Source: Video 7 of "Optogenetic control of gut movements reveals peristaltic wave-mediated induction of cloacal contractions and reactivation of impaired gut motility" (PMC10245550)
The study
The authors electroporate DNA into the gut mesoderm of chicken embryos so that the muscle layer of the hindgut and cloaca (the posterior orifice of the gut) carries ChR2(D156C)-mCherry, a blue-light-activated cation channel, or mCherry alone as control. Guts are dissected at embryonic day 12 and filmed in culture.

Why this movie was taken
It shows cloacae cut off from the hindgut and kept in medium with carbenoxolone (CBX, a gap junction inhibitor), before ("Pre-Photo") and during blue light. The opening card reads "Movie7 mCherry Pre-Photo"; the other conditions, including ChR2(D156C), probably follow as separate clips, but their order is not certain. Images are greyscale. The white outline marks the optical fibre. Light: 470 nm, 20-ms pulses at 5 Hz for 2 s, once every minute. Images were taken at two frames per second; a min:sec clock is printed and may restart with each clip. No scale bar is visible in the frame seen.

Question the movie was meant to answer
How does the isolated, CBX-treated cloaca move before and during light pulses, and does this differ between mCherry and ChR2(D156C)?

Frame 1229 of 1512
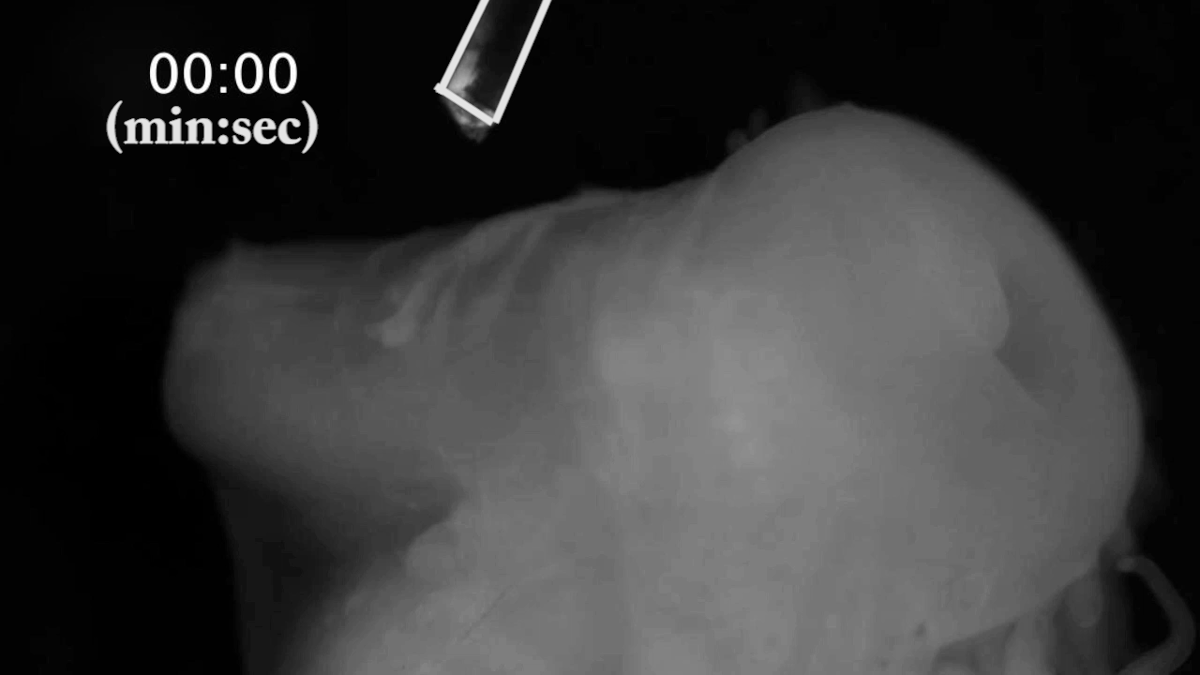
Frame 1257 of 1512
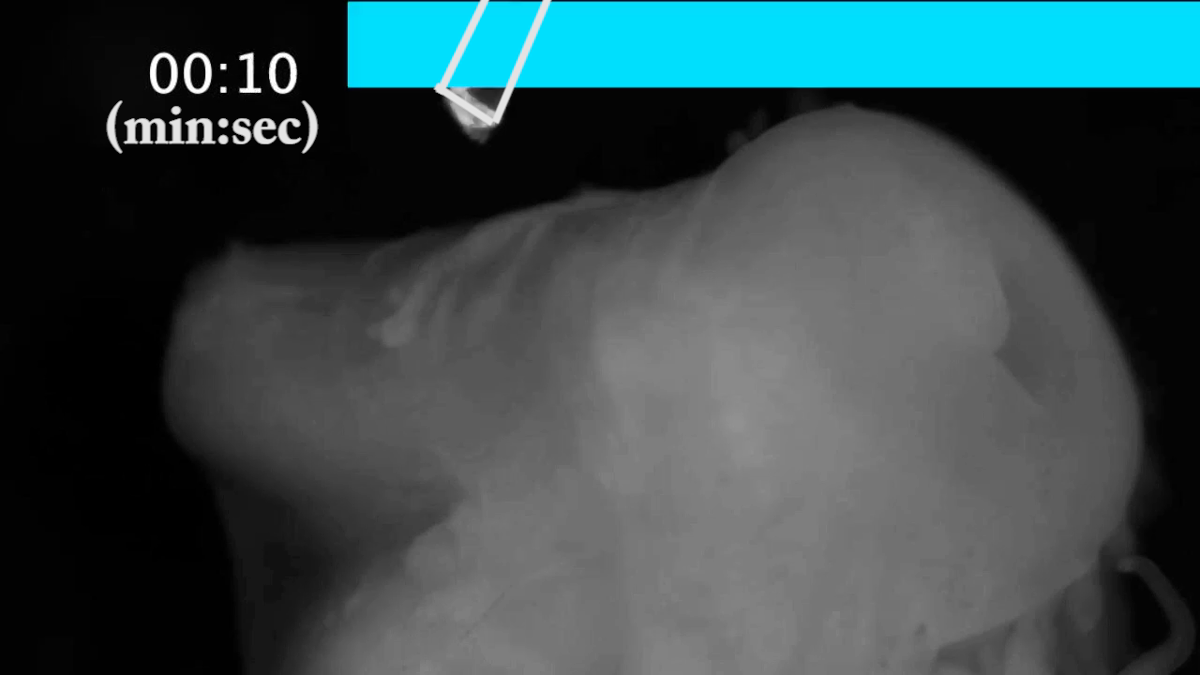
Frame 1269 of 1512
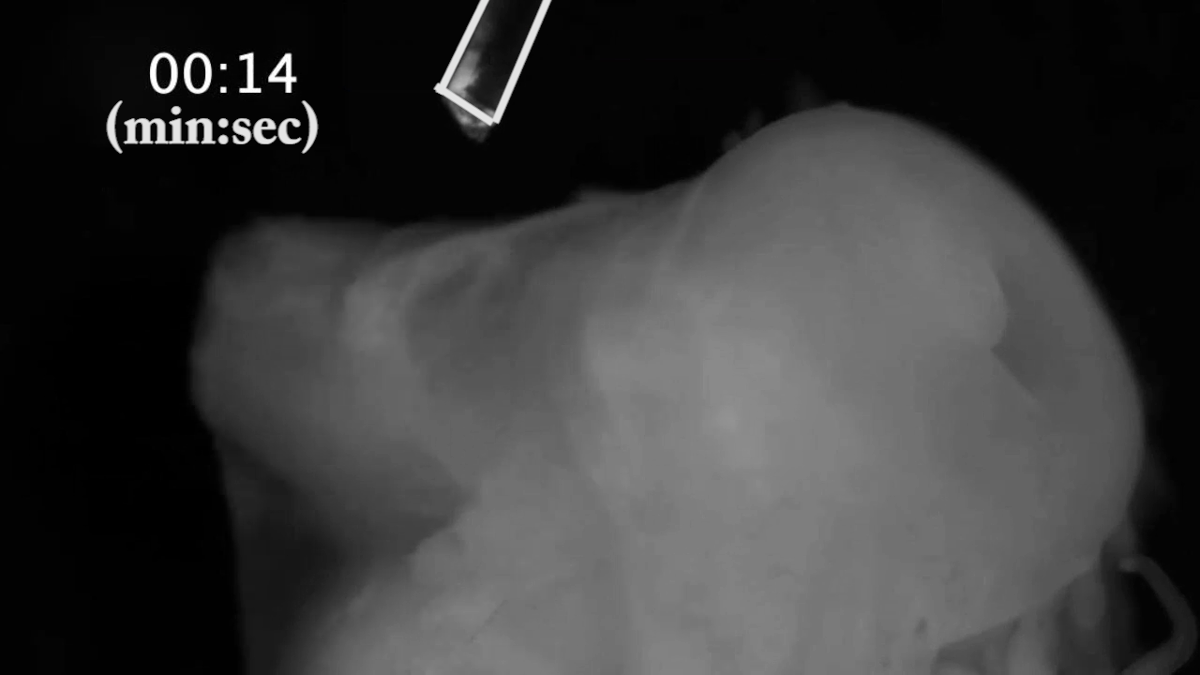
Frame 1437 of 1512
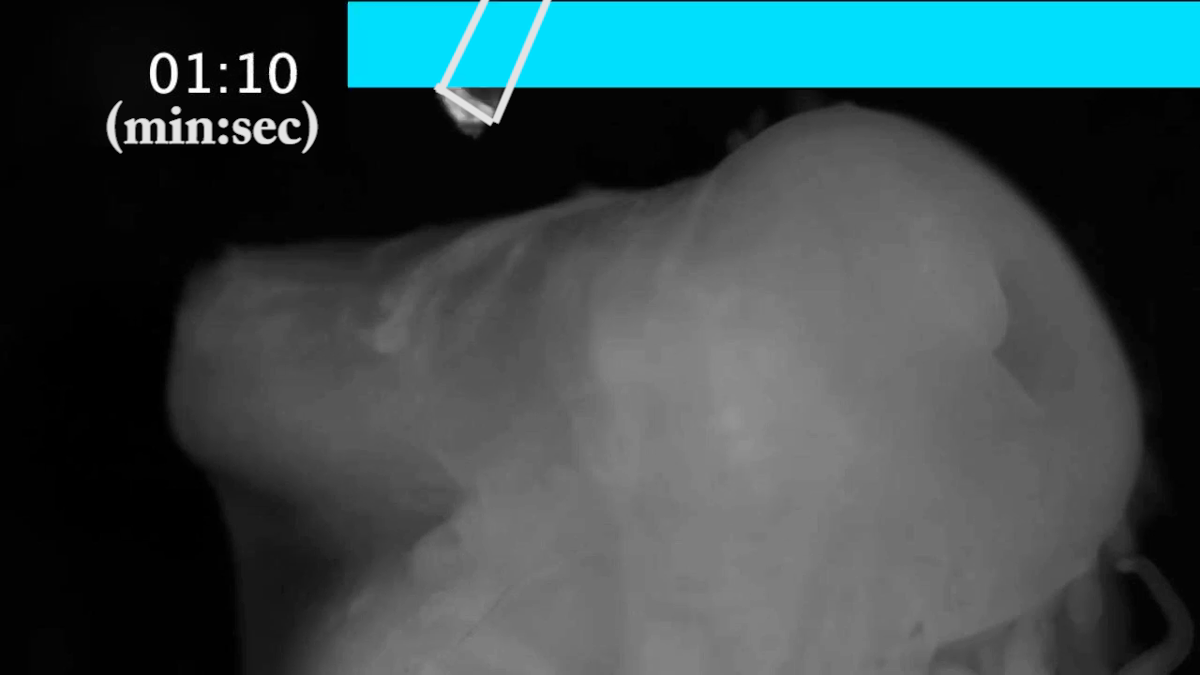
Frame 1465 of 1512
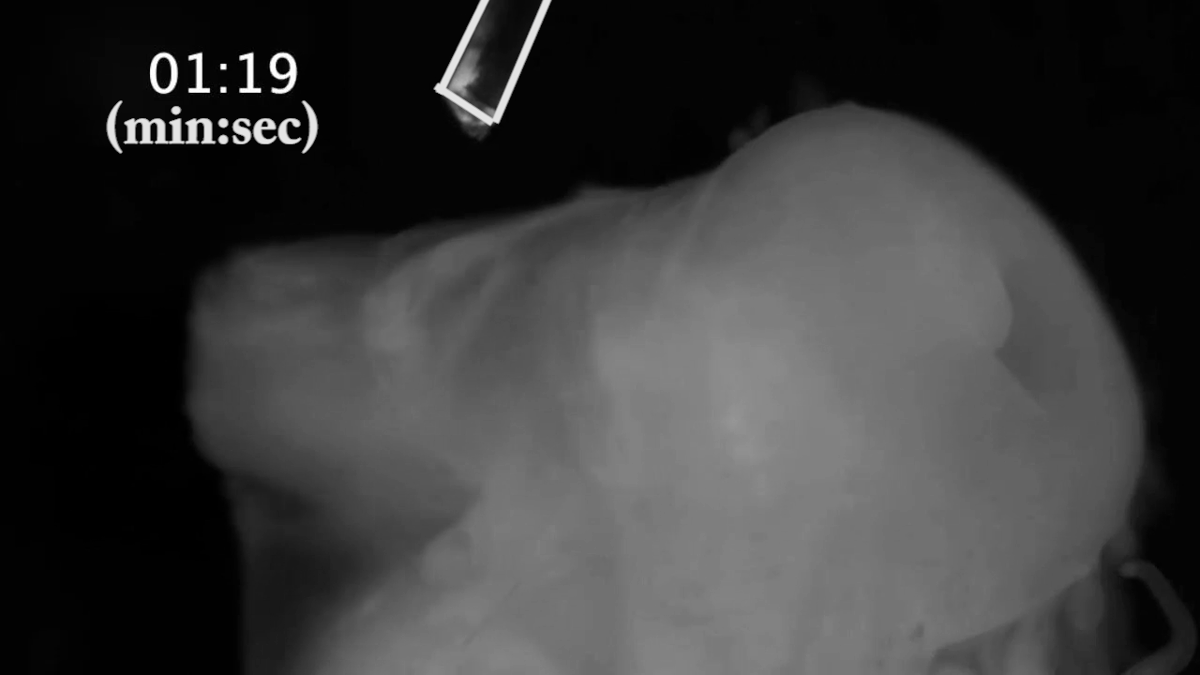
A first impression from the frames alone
After light, the channel-bearing cloaca contracts in a different shape, and its next unlit contraction has that shape too. The sampled pre-light contractions (for example frames 937-948 and 1078) lift and draw in the free end while the narrow oblique wall folds stay largely separate. In the illuminated clip (1269, 1293, 1336, 1465) the folds merge into a broad arched ridge around a hollow, and the rounded lower bulge of the free end flattens, most clearly at 1293 and 1336. The unlit contraction at 0:36 looks like the light-associated ones, not like those of the previous clip. Inference: the first train may have recruited a different muscle region, perhaps circular muscle or the lip of the opening, and left it easier to recruit, either through slow-closing channels or altered excitability. A changed starting posture between clips, which gives more slack to fold, is a simpler alternative.

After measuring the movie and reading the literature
Light changes how a chick cloaca contracts
In one drug-treated chick cloaca carrying a light-gated channel, both filmed light trains evoked a folding contraction stronger in shape than any of five before light, and the single unlit contraction between them was intermediate, which leftover folding could explain.

The needed tests that could not be run come first. A light after-effect needs many unlit contractions, several cloacae, a channel-closing light and a control scored the same way. There is one unlit contraction in one specimen, and the mCherry control was judged by eye only. No cause is therefore shown.

Before light, the cloaca contracts by raising and drawing in its free end. The tip stays rounded and the oblique neck folds stay mostly separate. After light, in 2 of 2 trains, the end lifts, the folds join into a curved ridge and the end then drops with a flattened face. Movement begins within about two seconds of light onset. On a scale of match to the evoked ridge minus match to rest, five pre-light windows peak between -0.13 and +0.11, two of them above zero, while the independent second evoked response reaches +0.48. The evoked difference is real but graded.

The single unlit contraction at 0:35 also shows a ridge and flat end, and scores +0.28. It is intermediate. It lifts about 14 pixels against 36-37 in the evoked ones, although optical flow puts its lift near that of the weak pre-light contractions. Its score starts already raised, and its rise is no larger than in two pre-light contractions. The end face had also not regained its rounded form. An ordinary contraction from incompletely relaxed folds is thus the leading account, about 40 percent. A lingering effect of light through slowly closing channels is possible: the authors cite a 76-second time constant. Drift under CBX is a third candidate.

Posture alone is less likely. Resting folds match at 0.95 across clips, the body did not shift, and a pre-light contraction from that rest did not form the ridge. Still, the fibre had moved about 24 pixels and the tip was about 30 pixels shorter.

For the evoked shape, light probably recruits the labelled, illuminated wall, perhaps including ring-oriented muscle. That is inferred from ridge geometry and circular labelling in the gut; layers in this cloaca are untested.

Movie 5 shows end wrinkling after light without CBX, but offers no pre-light contraction for comparison in the frames sampled.

The paper reports timing, intensity and counts, not shape. As I read Fig 6B, its trace does not match this clip's first 94 seconds, so the filmed first train may not have been the specimen's first. What is left as new is a light-associated contraction shape in one specimen; the after-effect is unproven.

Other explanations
(a) Light after-effect through slowly closing D156C channels or altered excitability, about 25-30% for the unlit contraction. For: the source cites a 76 s time constant, so about 70% of conductance could remain 25 s later (calculation, inferred). Against: n=1, equal-sized pre-light score rises, no voltage, calcium or closing-light test.
(b) Pattern drift with time in CBX (10-20 versus 20-30 min), about 20-25%. For: pre-light scores vary and two late ones are higher. Against: abrupt change at the first train in the clip.
(c) Changed posture or slack, about 10%. For: tip edge at 179 versus 148 px, fibre moved about 24 px. Against: resting folds match at 0.95, body did not shift, and the contraction at 834 from that rest reached only -0.13.
(d) Focus, compression, scaling or splice artefact, under 3%: smooth dense sequences, stable body, second evoked match.
(e) Blue light or heat without channel, about 3%: no locked mCherry response by eye, paper responsivity 12.5%. Its contraction shape was not quantified here.

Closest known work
PMC10245550 (source, opened) is nearest: same preparation, light-locked contractions in CBX; it does not analyse shape or after-effects. What is left as new is only the shape difference in one specimen and an unexplained intermediate unlit event.
PMC8039938 (opened, passages): ChR2(H134R) drive of mouse gastric muscle; CBX stopped spontaneous phasic activity and weakened and slowed light-evoked force. Same direct muscle drive; differs in organ, channel and readout (force, no shape in the passages read).
PMC8874353 (opened, passages on cloaca): cloacal contractions coupled to hindgut waves; no light or shape comparison in the passages seen.
Search abstracts only, not opened: PMC5319669 (chick gut motility and circular muscle), PMC5900429 (circular and longitudinal strain mapping), PMC12618367 (model of uncoordinated circular and longitudinal contraction).

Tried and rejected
Fixed-row edge and brightness traces mixed tip travel with shape and were replaced by translation-tolerant templates. Ridge maximum was dropped because the fold moves through its window; end-face bulge is used cautiously because it fails at extreme lift. Optical flow did not separate the classes. My earlier argument that the unlit score jump itself excludes mechanical memory is withdrawn: two pre-light contractions jump as much. Posture as sole cause is disfavoured by the matched-rest contraction at 834. Searches found no report of the after-effect, within open papers, titles and abstracts only.

